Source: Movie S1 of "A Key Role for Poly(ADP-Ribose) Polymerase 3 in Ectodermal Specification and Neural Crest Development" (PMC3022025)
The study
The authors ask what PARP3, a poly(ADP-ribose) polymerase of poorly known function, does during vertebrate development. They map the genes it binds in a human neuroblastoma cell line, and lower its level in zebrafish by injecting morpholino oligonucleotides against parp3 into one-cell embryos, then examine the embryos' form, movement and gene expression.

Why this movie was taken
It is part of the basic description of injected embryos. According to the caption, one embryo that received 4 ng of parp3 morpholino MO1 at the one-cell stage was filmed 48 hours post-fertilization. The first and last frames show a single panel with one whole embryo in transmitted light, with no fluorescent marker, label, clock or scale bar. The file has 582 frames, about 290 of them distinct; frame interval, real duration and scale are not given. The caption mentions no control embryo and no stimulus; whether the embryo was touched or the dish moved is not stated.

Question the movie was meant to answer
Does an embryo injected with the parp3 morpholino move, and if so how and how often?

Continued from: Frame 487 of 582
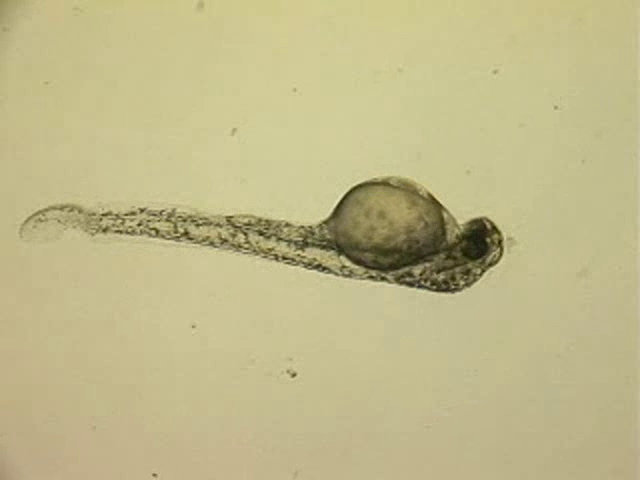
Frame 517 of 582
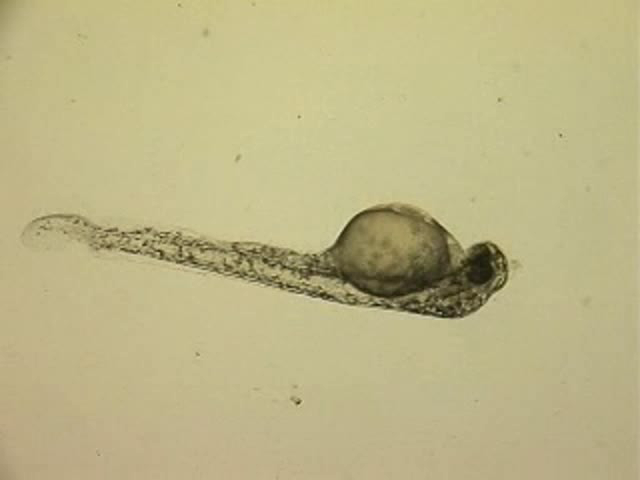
The fifth bout of strokes has ended, and the embryo settles back into rest. Early on, the rear trunk and hooked tail swing another 2–4 degrees toward the yolk side relative to the debris while the yolk rides with the dish. The faint curve of the rear trunk, hollow on the back side, straightens as the tail catches up, over about ten frames. The tail then holds its new angle with no clear rebound, flick or opposite bend.

This is probably the relaxation of the last back-side stroke, with the trunk returning to its resting shape much more slowly than during beating. The dish moves toward the back side, so drag could help the tail lag, yet later dish movement adds no further swing.

Bouts separated by rests fit intermittent motor drive, but without a frame interval or control they cannot establish an abnormal rate or show a PARP3 effect.

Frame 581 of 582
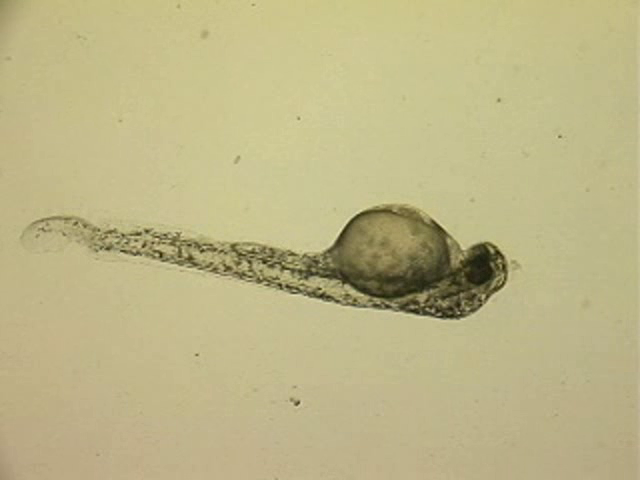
The embryo's trunk muscles stay at rest through the end of the movie, with no bend, tail flick or stroke evident, while its heart goes on beating. Head, yolk, straight trunk and hooked tail keep their places relative to the debris to within a small error. The dish also lies almost still, so this quiet is not masked by carriage. In the cleft between yolk and eye the heart's pulse continues about every 19–20 frames, as in earlier rests, so it shows no obvious slowing after activity.

The motor system therefore works in short bouts of rapid, shallow, two-way strokes between rests of very different length, and these strokes turn the body far more than they propel it. Long rest is normal at two days, and no clear touch was given, so escape ability is untested. The tail hook outlasts both activity and rest, best explained by lasting malformation. Without a control or timescale, neither the weak strokes nor the shape can be assigned to PARP3 loss.

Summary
In zebrafish, hindbrain and spinal neurons drive motor neurons that contract trunk muscle around a stiff notochord, bending the body. At 2–3 days swimming consists of long but infrequent episodes of small tail bends (PMC7029186), with long rests between. The movie gives frame numbers only.

This parp3-morpholino embryo keeps a nearly straight trunk and a hooked tail. Its trunk muscles work in five bouts, at about frames 1–12 (already under way at the start), 54–80, 127–170, 393–432 and 448–487. In each, the trunk bends toward the yolk side and then toward the back side, reversing every one to three frames. Between bouts the trunk is still, apart from one faint flick near frame 334 and small pivots near 263–343 better explained by drag. Each bout turns the body the same way, by about 5 to 27 degrees, leaving it about 80 degrees from its first orientation, with little forward travel. The heart beats about every 19 frames.

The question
Largely answered for this embryo: it moves actively, in five bouts that fill about 28% of the frames. The strokes are rapid, shallow and two-way, so they look like weak burst swimming that pivots the body and hardly carries it forward. The fourth bout (393–432) shows this best, because the dish is still. The rests last about 40, 45, 220 and 15 frames, and then at least 90.

"How often" has no real time, because the frame interval is unknown. Measured in heartbeats, the four bouts after the first, whose start is not seen, last roughly one and a half to two and a half beats, and the whole movie about 30. The beat may be faster than the camera samples, so stroke frequency cannot be read. The fourth bout is probably spontaneous; for the others a trigger cannot be excluded. Touch escape was not evidently tested, and without a control, weak movement cannot be blamed on PARP3 loss.

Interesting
1. The tail hook persists from frame 1 to 581, opening only during bends toward the yolk side. Tail extension, notochord or fin-fold growth may be defective. I am fairly sure it is lasting, but unsure of its cause. Imaging anaesthetised embryos, with control morpholino, mRNA rescue and a parp3 mutant, would separate malformation from contraction and from morpholino toxicity.

2. The strokes go both ways, yet every bout turns the embryo the same way with little forward progress. Bends toward the yolk side look deeper, so unequal drive, steering by the hooked tail, or lying on one side could explain it. Confidence is low. High-speed filming from above, with touch trials and motor-nerve recordings, would measure left-right balance and true beat frequency; straight-tailed siblings would test the hook.

3. The heart beats regularly in the cleft between yolk and eye, beside a clear space under the outer membrane. The beat shows the embryo is alive with a steady rhythm; the clear space may still be mild oedema, which is a guess. Timed heart-rate and blood-flow imaging against controls would test it.

